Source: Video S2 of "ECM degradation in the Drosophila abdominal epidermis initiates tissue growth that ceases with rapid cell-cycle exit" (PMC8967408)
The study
The authors film living Drosophila pupae and use cell segmentation, tracking, laser cuts and simulations to study how histoblasts, the progenitor cells of the adult abdominal epidermis, build that tissue. Histoblasts sit in small groups called nests, next to large larval epithelial cells.

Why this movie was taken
It shows one wild-type pupa (wild-type movie 1) at successive stages of the image analysis pipeline. E-cadherin::GFP marks cell junctions (shown in grey). Confocal, one frame every 2.5 min, 25°C, from 16 to about 33 h after puparium formation (hAPF); the clock reads hours:minutes hAPF. A title card opens the movie. Other sections may replay the same period with different overlays. In the last frame, coloured patches cover part of the tissue; they probably mark tracked lineages, each colour being one starting cell and its descendants, but no label confirms this. In the paper's figures of this region, dorsal is up and anterior is left. No scale is given for the movie.

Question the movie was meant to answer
What do individual histoblasts and their nests do over this period, and can each cell be followed throughout?

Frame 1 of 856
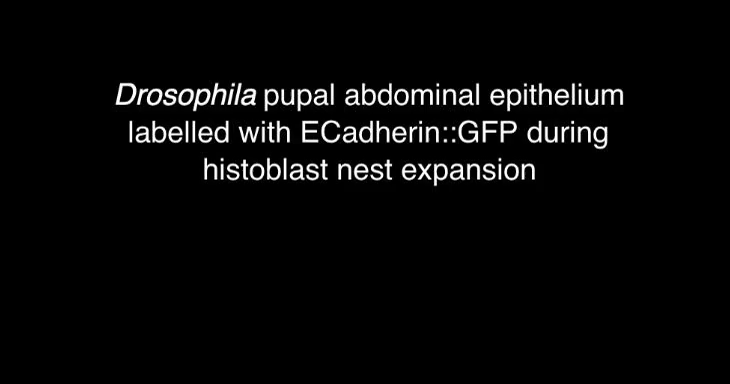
The abdominal epidermis of the pupa is about to replace itself while remaining a continuous barrier. Two cell populations share this sheet: large larval epithelial cells, known from other work to be polyploid and doomed, and small diploid histoblasts, grouped in nests, which build the adult epidermis. E-cadherin::GFP marks the adherens junctions that join neighbouring cells, so it outlines each cell's apical surface and should make divisions, neighbour exchanges and cell losses readable.

Earlier studies show that histoblasts wait in G2 through larval life, then divide rapidly after the ecdysone pulse at pupariation, at first with little growth, so the cells become smaller. From roughly 15 hAPF, the nests spread while larval cells constrict apically, leave the sheet and die, and nests eventually fuse. Spreading could draw on division, cell growth, rearrangement and active crawling at the nest edge, as well as space freed by larval cells. Following every histoblast from 16 to about 33 hAPF should help separate these contributions.

This opening card shows no tissue; it only names the epithelium, the E-cadherin label and the process, nest expansion. The nests' starting size and shape therefore remain unknown; at 16 hAPF they would probably still be compact islands among larval cells.

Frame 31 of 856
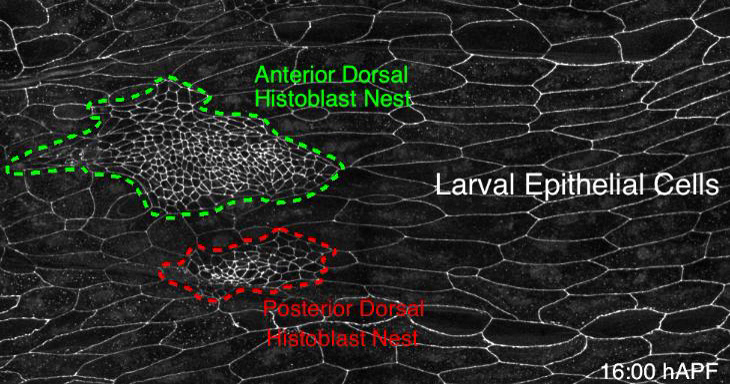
At 16:00 hAPF the anterior and posterior dorsal nests are still separate islands, with a strip of larval cells between them. Their histoblasts are tiny and densely packed beside the long larval cells, as expected if earlier divisions outpaced growth. The anterior nest has several times more cells; other work reports that it also starts with more founders.

The nests are less compact than I suggested: the anterior one tapers to points. Histoblasts near several margins have broader or more stretched apices than those in the core, perhaps because edge cells crawl or are pulled by larval neighbours. A single time point cannot separate these.

E-cadherin forms unbroken outlines around the larval cells, so the barrier looks intact. A few larval cells are small and lens-shaped, but only later shrinkage would show they are constricting. The nest positions suggest anterior is up here, unlike in the paper's figures, so larval cells would be elongated dorsoventrally.

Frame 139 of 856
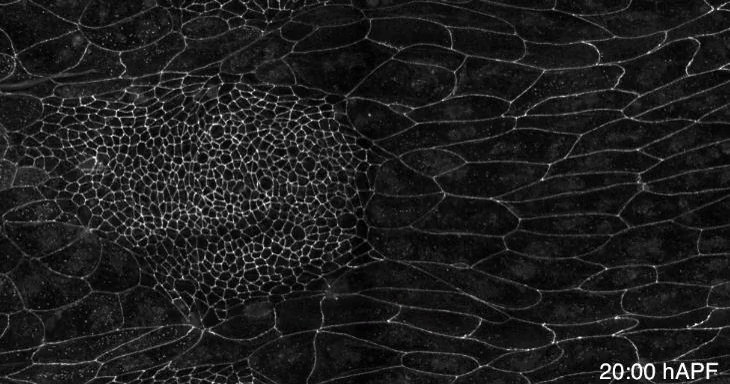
The two dorsal nests have joined into one histoblast sheet: the larval strip between them had narrowed by 17:00, the nests met along most of their facing edges by 18:30, and by 20:00 the seam is hard to pick out. Larval cells there are lost by apical shrinkage. One apex caught between the nests dwindles from about 16:50, is a small patch ringed by histoblasts by 18:00, and is gone by 18:30. It probably constricted and left basally, although exit itself is not visible; others may have been displaced.

Proliferation is helping to fill the space. The histoblasts are far more numerous, and scattered ones have enlarged, round apices, at different places each time, as expected of cells rounding up for mitosis. Core apices look slightly larger than at 16:00, so the nest is no longer merely subdividing a fixed area.

The anterior nest's pointed tip, probably its dorsal end, advanced little while its flanks filled in, leaving a blunt front. Several larval cells ahead of it became shorter and rounder rather than shrinking evenly, perhaps compressed by the nest. Histoblasts at the top and bottom edges of the field probably belong to neighbouring segments.

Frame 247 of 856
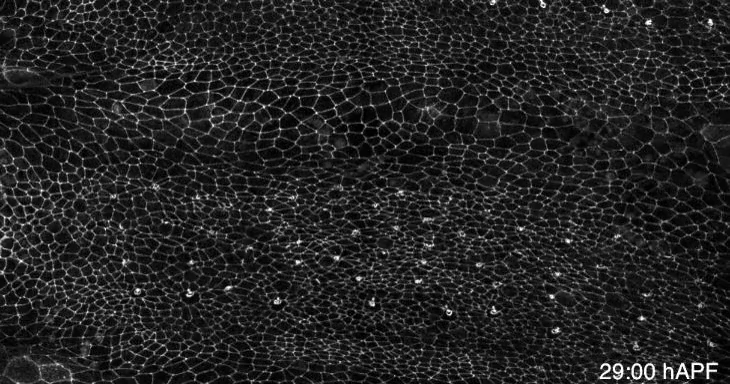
Histoblasts have taken over almost the entire field from the larval cells. Their dorsal front advanced steadily and left the view between 27:30 and 29:00. Larval cells ahead of it became shorter, rounder and sparser, consistent with constriction and loss, though not all can be followed to exit. Fusion with the top and bottom histoblast groups began laterally and spread dorsally as the larval strips between them disappeared, supporting their origin in neighbouring segments.

Growth, stretching or both now contribute: apices are largest along the upper fusion zone, while many central ones lengthen dorsoventrally. Rounded, mitotic-looking cells become less conspicuous, so division may be slowing.

E-cadherin-rich foci appear from about 21:30 in a row near the former nest seam, then more anteriorly by 27:30. Their regular spacing and persistence suggest bristle precursors and their progeny rather than debris, but no fate marker confirms this. The sequence fits anterior being up, with posterior bristles specified first.

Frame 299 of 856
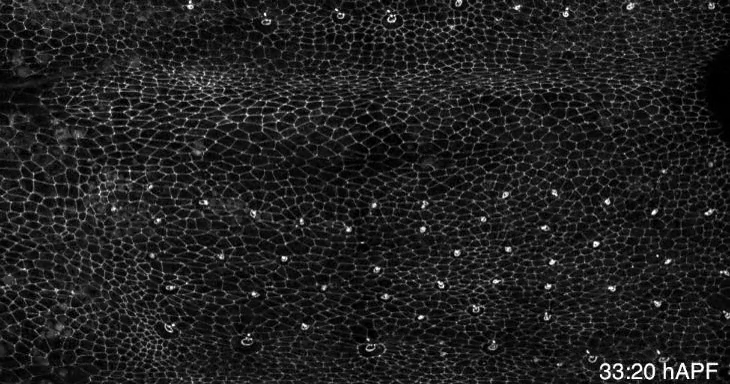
The histoblast sheet is shifting from invading territory to reshaping and differentiating. Of two large larval cells left at the posterior lateral corner, one is a blurred remnant at 29:40 and gone by 30:10. The other slides toward the field edge and is out of view by about 31:10, so its fate is unknown.

Along the anterior fusion zone, the broad apices become smaller, and a band of narrow, dorsoventrally elongated cells sharpens there from about 30:30. This weakens permanent growth as the reason they were large: they were probably stretched while closing the gap, then relaxed or constricted. The band may be an early fold at the segment boundary, although tilt could exaggerate the flattening. Many core apices meanwhile broaden, so cell sizes become more even. Few cells look mitotic, consistent with slowing division.

The E-cadherin-rich foci become compact and bright, and the posterior row spreads apart and develops larger rings. This strengthens the bristle interpretation: the rings probably outline socket cells encircling shaft cells, with the posterior row more advanced.

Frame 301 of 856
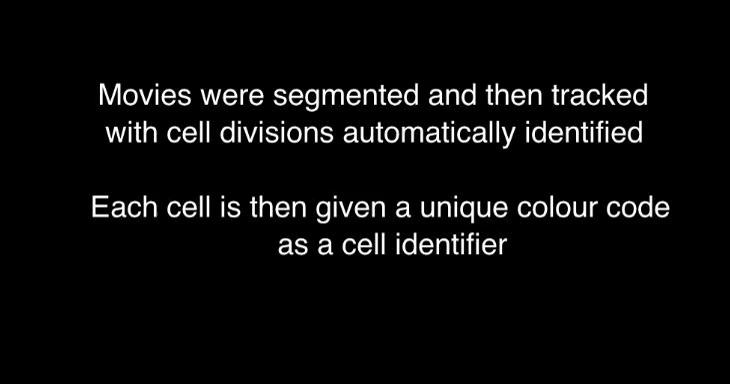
The epidermis does not change here. The raw sequence ended at 33:20 hAPF with a continuous histoblast sheet, and this card introduces a replay in which segmented cells are tracked, divisions are detected automatically and each cell carries its own identity.

Cell identity matters because an apex can shrink in several ways. The broad histoblasts along the anterior fusion zone may have relaxed or constricted, as I suggested, but they could also have divided, which splits one apex between two daughters, or been replaced in view by smaller neighbours. Tracks can separate these, and can test whether division really slows and whether larval cells vanish within the sheet or leave the field.

The tracks are least certain where E-cadherin outlines are crowded, as in the narrow-celled anterior band and the probable bristle rings. The card says colours identify cells, and does not say whether daughters keep their mother's colour.

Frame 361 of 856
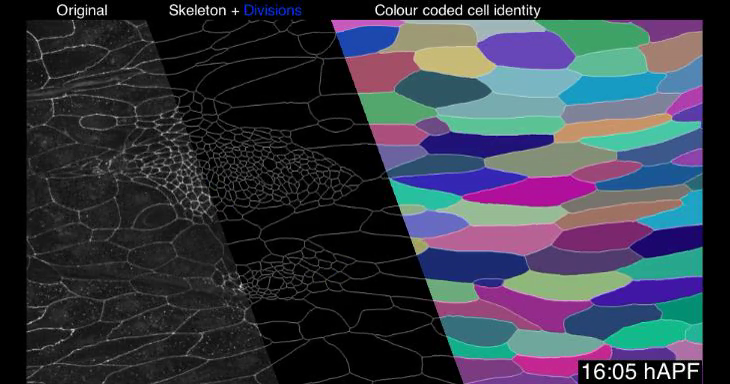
The epidermis is back at its starting state: the clock reads 16:05 hAPF, so nothing new has happened and the two dorsal nests are again islands among larval cells. The outlines now give a baseline. Larval cells fit together without gaps across the dorsal side, mostly elongated dorsoventrally, which supports an intact barrier before replacement begins. A few much smaller larval apices sit among them, including one dorsal to the posterior nest. They are candidates for early constriction, but only continued shrinkage of the same identity would show it.

The traced outlines also confirm that many histoblasts toward the dorsal ends and margins of the nests have broader apices than the packed core, whether through crawling, pulling by neighbours or different division histories.

No division is marked in the histoblasts shown as outlines. That does not mean they are quiescent, since one early time point samples little of the cycle and only part of each nest is displayed this way.

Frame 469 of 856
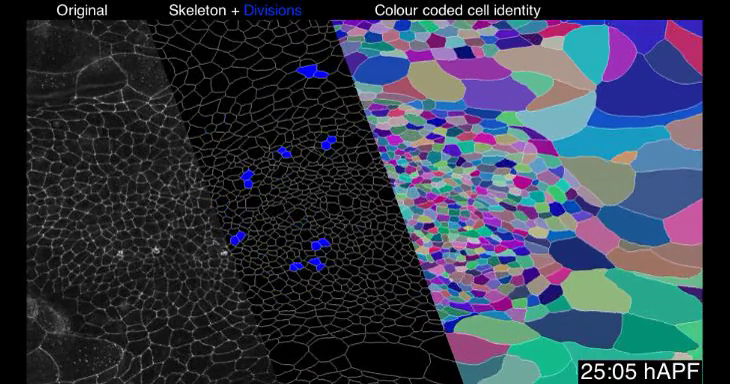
Larval cells are lost from within the sheet, so displacement alone cannot explain the nests' advance. Individual identities shrink while their neighbours close around them: a cell reached by the dorsal front at 20:35 is a remnant by 22:05 and gone by 23:35, and another just ahead of it has vanished by 25:05. Others disappear by 20:35 while still surrounded by larval cells, so visible histoblast contact is not required. The small larval cell dorsal to the posterior nest also dwindles and disappears by 22:05, supporting early constriction. This is probably apical constriction and basal exit, although exit itself is not visible. Surviving larval cells shorten, widen and shift dorsally, keeping the sheet continuous.

Marked daughter pairs remain scattered through the nest. Each mark is brief, so counts jump between frames, but from 19:00 to 25:05 they average three to five at a time, somewhat under 1% of the outlined histoblasts, with no sustained decline. My suggested slowing had therefore not begun. A pair among the broad anterior cells makes division a plausible contributor to their later shrinkage. Neighbouring histoblasts rarely share a colour, so daughters probably receive new identities.

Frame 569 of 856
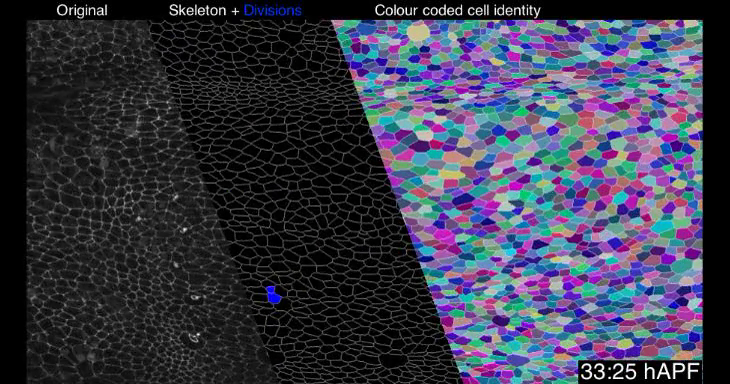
Histoblasts finish replacing the visible larval cells, fastest between 25:05 and 27:45, and the sheet then evens out. Larval cells in the anterior strip shrink and vanish between the converging histoblast fronts, consistent with constriction and exit. One large dorsal larval cell instead rounds up while its neighbours thin into crescents around it. This group moves dorsally and is out of view by 29:15, so its loss cannot be claimed.

Expansion changes its basis. Marked daughter pairs average about four per frame until roughly 29:00, with eleven at 27:25, then fall below one after 32:00. Meanwhile the typical histoblast apex hardly changes from 25:05 to about 28:00, then enlarges by roughly 40% by 33:25. Proliferation therefore slows as apical spreading takes over. Against this trend, broad histoblasts behind the dorsal and anterior fronts become smaller and more uniform after 29:15, probably through relaxation of stretch plus some division.

The narrow, dorsoventrally elongated anterior band persists in the traced outlines, fitting a forming segment boundary. Isolated broad outlines, near the posterior bristle row and in the anterior neighbouring segment, may be bristle sockets.

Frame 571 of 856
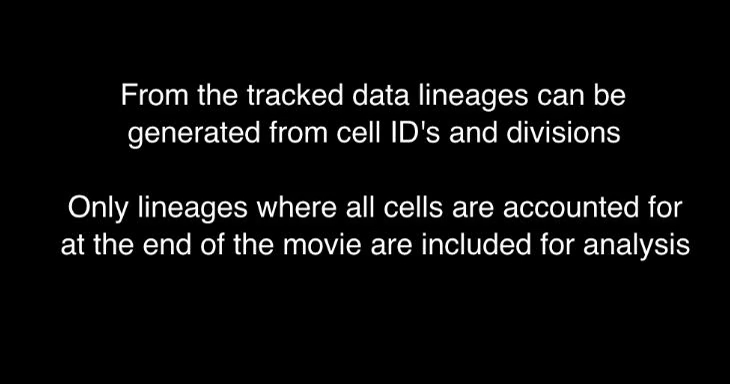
The epidermis does not change here. The tracked replay ended with a continuous histoblast sheet, and this card introduces lineages built by linking cell identities through divisions, which fits daughters receiving new identities.

Lineages can show what snapshots cannot: how many descendants each founder histoblast leaves, whether proliferation slows because all cells stop together or because some stop early, and whether sisters stay adjacent or are separated by neighbour exchange. They can also test whether the broad anterior cells shrank by dividing.

The card admits only lineages with every cell accounted for at the end, so not every histoblast can be followed throughout. Descendants of the dorsal front, which left the view, will probably be under-represented, as will cells near the field edges. The card does not say whether a histoblast that dies counts as accounted for. If not, the retained families would understate cell loss.

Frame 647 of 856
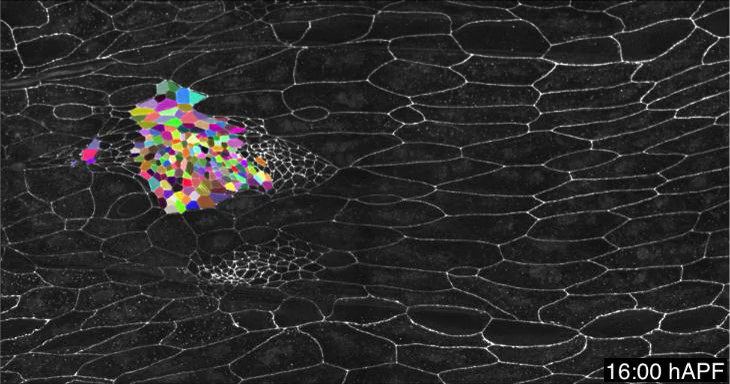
The epidermis is back at 16:00 hAPF, so nothing new has happened, but the lineage starting points are now visible. Most coloured histoblasts form a nearly continuous block in the lateral and central anterior nest, with a few in its lateral taper. Neighbours mostly differ in colour, as expected if each patch is one starting cell. These cells are founders only for this movie: earlier work shows that histoblasts have already divided since pupariation, so neighbours may be sisters.

The nest's dorsal tip is almost entirely uncoloured, supporting my expectation that families reaching the dorsal front would be lost as they left view. The posterior nest is also uncoloured, perhaps because its crowded junctions hindered tracking or because it was not analysed. These families therefore cannot represent the leading dorsal cells or compare the two nests. They do include broad histoblasts along the anterior margin, so their later divisions may help show how the apices behind the anterior front became smaller.

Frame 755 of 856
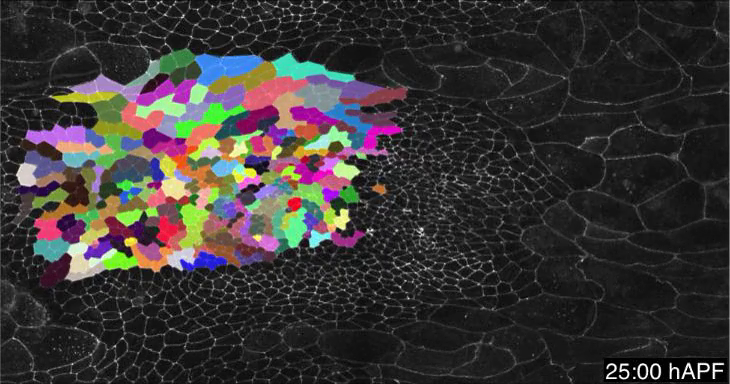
Each histoblast family grows mostly as a compact patch, so the nest expands largely as a connected sheet rather than by cells dispersing. The same founders' descendants occupy the anterior margin throughout, and many central patches come to contain several cells. Coherence implies that most neighbour exchanges are local.

Growth is fairly even in direction at first. From about 20:30 the labelled block lengthens much faster dorsoventrally, and anterior families stretch along that axis, probably from pulling or local intercalation as well as growth. Some broad anterior founders have become multicellular patches, confirming that they divide.

Where the two nests met, the anterior families' ragged posterior edge becomes smooth without visible interleaving. Earlier work places the anterior–posterior compartment boundary between these nests, which probably limits mixing.

Uncoloured histoblasts lead the dorsal advance, so these families still say little about that front. The isolated lateral family meets the block by about 19:50, then shrinks from 20:10 and disappears by about 21:00 while its neighbours close over its place. This could be delamination or a tracking loss. If it is delamination, the retained lineages can include families that lose cells.

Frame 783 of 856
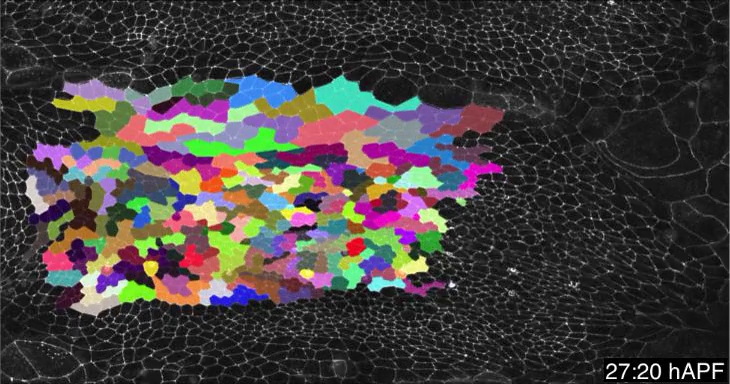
The labelled histoblast families are expanding mainly along the dorsoventral axis: their block lengthens by about a quarter and deepens by roughly 8% along the anterior–posterior axis between 25:00 and 27:20. Pure convergent extension would narrow it, so tissue area is increasing. Traced apices keep nearly the same typical size over this period, and daughter pairs are still being marked in the tracked replay, so added cells that grow back to size probably supply much of the area. Patches stay coherent.

As the larval strip ahead closes and neighbouring-segment histoblasts arrive, the families' bulging anterior margin flattens, and several marginal apices stay broad or widen, consistent with stretching during fusion. The posterior edge straightens without interleaving, further supporting restricted mixing at the probable compartment boundary.

One small isolated family, surrounded by uncoloured histoblasts, keeps its size until about 25:40, then shrinks and is gone by about 26:50 while neighbours keep the sheet closed. This could be delamination, or a bristle lineage leaving the surface, though exit itself is not visible. Like the lateral family lost earlier, it suggests that the lineage filter can include families that lose cells, if tracking is sound.

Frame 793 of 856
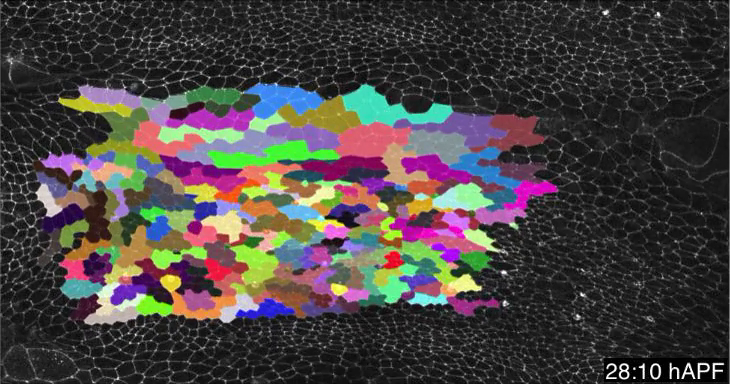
The histoblast sheet keeps elongating dorsoventrally while its last larval neighbours retreat. Movement is graded: families near the lateral end barely shift, whereas those at the dorsal end travel several times farther. The labelled block therefore stretches by 7–10% in 50 min, while deepening by about 3% along the anterior–posterior axis. Expansion along both axes again argues against pure convergent extension. Division still contributes, because daughter pairs are marked throughout this period in the tracked replay and typical apices are scarcely larger. The gradient fits tissue drawn dorsally, by an active front or larval constriction, but pressure from growth could also contribute; motion alone cannot identify the force.

Stretching extends into the uncoloured tissue, where the E-cadherin-rich foci of the probable posterior bristle row separate as they move dorsally. The remaining large dorsal larval cell is carried toward the field edge, while broad cells against the anterior families shrink as the closing strip narrows.

Families keep their neighbours, so stretching involves little mixing. One small central family swells and rounds by 27:50, then narrows, possibly reflecting mitosis, although daughters are not clear.

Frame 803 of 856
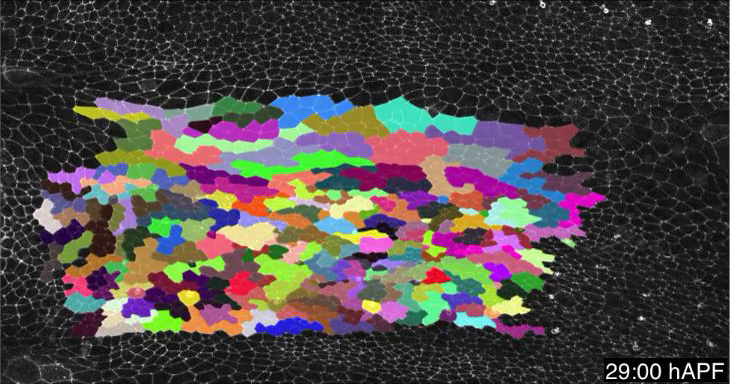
The histoblast sheet continues its steady, graded dorsal stretch as the last large dorsal larval cell is carried out of view by 29:00. It leaves the field before any apical collapse can be seen, so its fate remains open. The labelled block lengthens by about another tenth and deepens by about 3%, so tissue area is still increasing. Typical traced apices enlarge only slightly while daughter pairs are still marked, so cell number and apical spreading probably both contribute.

The stretch is uneven across the segment. Central and posterior families lengthen most, with their lateral ends nearly fixed, whereas the most anterior families also shift dorsally at their lateral ends and lengthen less. Contact with the neighbouring segment's histoblasts may change how that margin deforms. In the uncoloured dorsal tissue, probable bristle foci spread further apart.

Near the lateral anterior corner, a larval remnant flattens to a sliver, fitting apical constriction or squeezing between histoblast fronts. All families and neighbouring foci also shift posteriorly together, suggesting whole-tissue or sample drift rather than local crawling. Family order is retained, so deformation dominates over mixing.

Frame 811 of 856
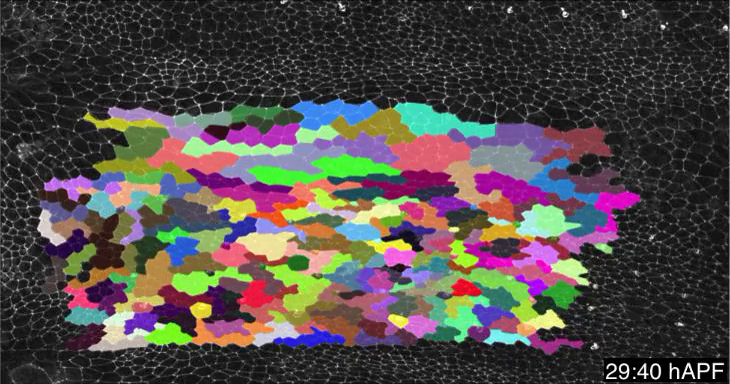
The histoblast sheet keeps expanding along both axes. The labelled block lengthens by about 7–8% in 40 min and deepens by roughly 4–5%, because its posterior edge shifts further posteriorly than its anterior edge. This continued gain in depth further disfavours pure convergent extension. It fits growing or stretching apices, with division contributing less as marked daughter pairs become sparser.

Lengthening is similar across the segment, with no consistent difference between anterior and posterior families. Lateral ends move little and dorsal ends move most, so the dorsal gradient persists. The anterior neighbour's bristle foci also move dorsally and slightly posteriorly, so neighbouring segments probably deform together, with some whole-sample drift superimposed.

At the anterior lateral corner, the larval sliver is no longer distinct, and small, bright-edged histoblasts crowd the fusion zone nearby, consistent with closure, although blur obscures its exit. Families retain their neighbours, and the posterior edge stays smooth, again without visible mixing.

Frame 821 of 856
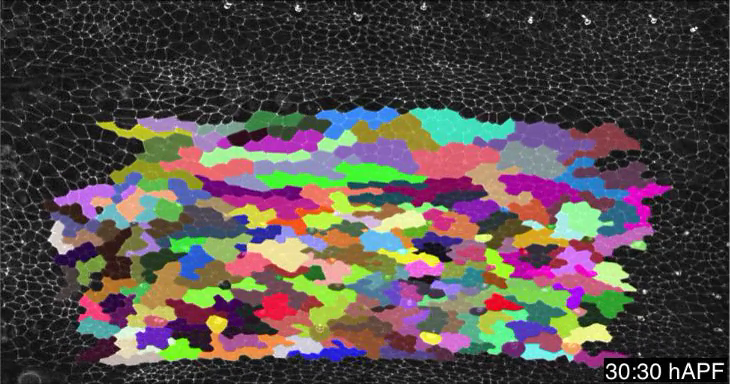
The histoblast sheet shifts from stretching mainly at its dorsal end to moving dorsally more as a whole. Until 30:10 hAPF the lateral ends of the labelled families stay almost fixed. After that they also move dorsally, while the dorsal end keeps advancing. The block lengthens only about 4–6% in 50 min and deepens about 4%, so dorsal stretch is slowing. Resistance may be yielding laterally, or the whole animal may be drifting; the block's posterior shift also suggests drift.

Stretch is graded across the segment: posterior families lengthen by about 7%, the most anterior by only 2–4%, because anterior lateral ends slide dorsally almost as far as their dorsal ends. The anterior neighbour's bristle foci spread along the same axis, so stretching crosses the fused segments.

Most families keep their neighbours, but one small posterior-dorsal family lengthens by about a third and pushes a point between adjoining families, suggesting local cell-shape change or intercalation. Small rounded families with ring-like E-cadherin outlines stay compact near the posterior edge, probably bristle lineages.

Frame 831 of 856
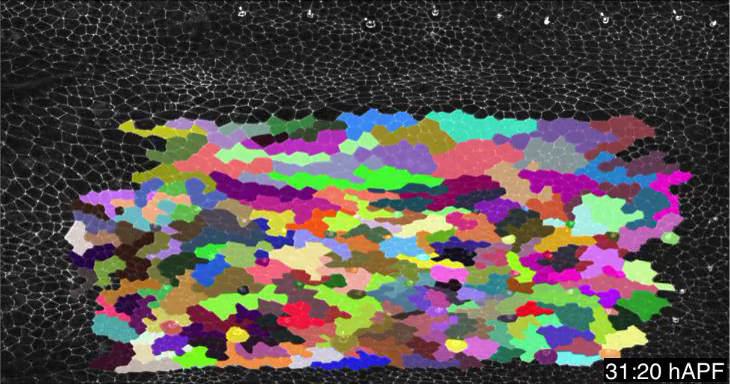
The histoblast sheet deforms differently along its two margins while much of it moves dorsally as a unit. Anterior families hardly lengthen, because their lateral ends advance almost as far as their dorsal ends. Posterior families lengthen by about 3–4%, as their dorsal ends outrun their lateral ends, so the gradient seen in the previous interval persists. A fused segment boundary might restrain the anterior margin, but shared drift and unequal pull remain possible.

The labelled block also deepens by about 3–5%, its posterior edge moving further posteriorly than its anterior edge, so apical expansion continues slowly. The narrow-celled band ahead of it does not widen with the block, consistent with a flexing or constricting boundary.

Within the block, several tiny families near the dorsal end become rounder and larger around bright E-cadherin foci. They are probably bristle cells enlarging apically, later than the posterior row, though fate is unmarked. Surrounding families keep their neighbours, so this differentiation proceeds with little visible mixing.

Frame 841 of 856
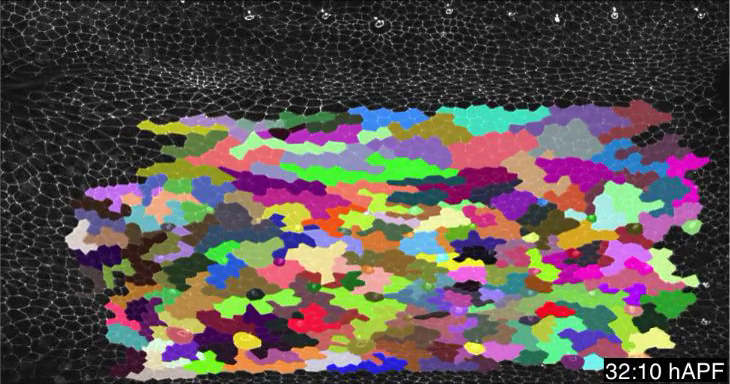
The histoblast sheet broadens along its anterior–posterior axis as bristle differentiation spreads. The labelled block deepens by roughly 3–5%, most at its dorsal end, where the anterior edge now shifts anteriorly, mainly between 31:30 and 31:50. The posterior drift I inferred does not account for this; the edges are separating, consistent with slow apical expansion.

The narrow-celled band ahead gets thinner, because the anterior neighbour's bristle foci do not retreat as fast as the families approach. This strengthens the idea of a compacting or folding segment boundary, although tissue curving out of focus would also foreshorten it.

Dorsal stretch continues unevenly: central and posterior families lengthen by about 2–3%, while anterior ones slide dorsally with little lengthening.

Small round families scattered through the block become larger and more conspicuous, including several dorsal ones. They are probably bristle cells expanding apically after the posterior row. Surrounding families largely keep their neighbours, and division is not evident.

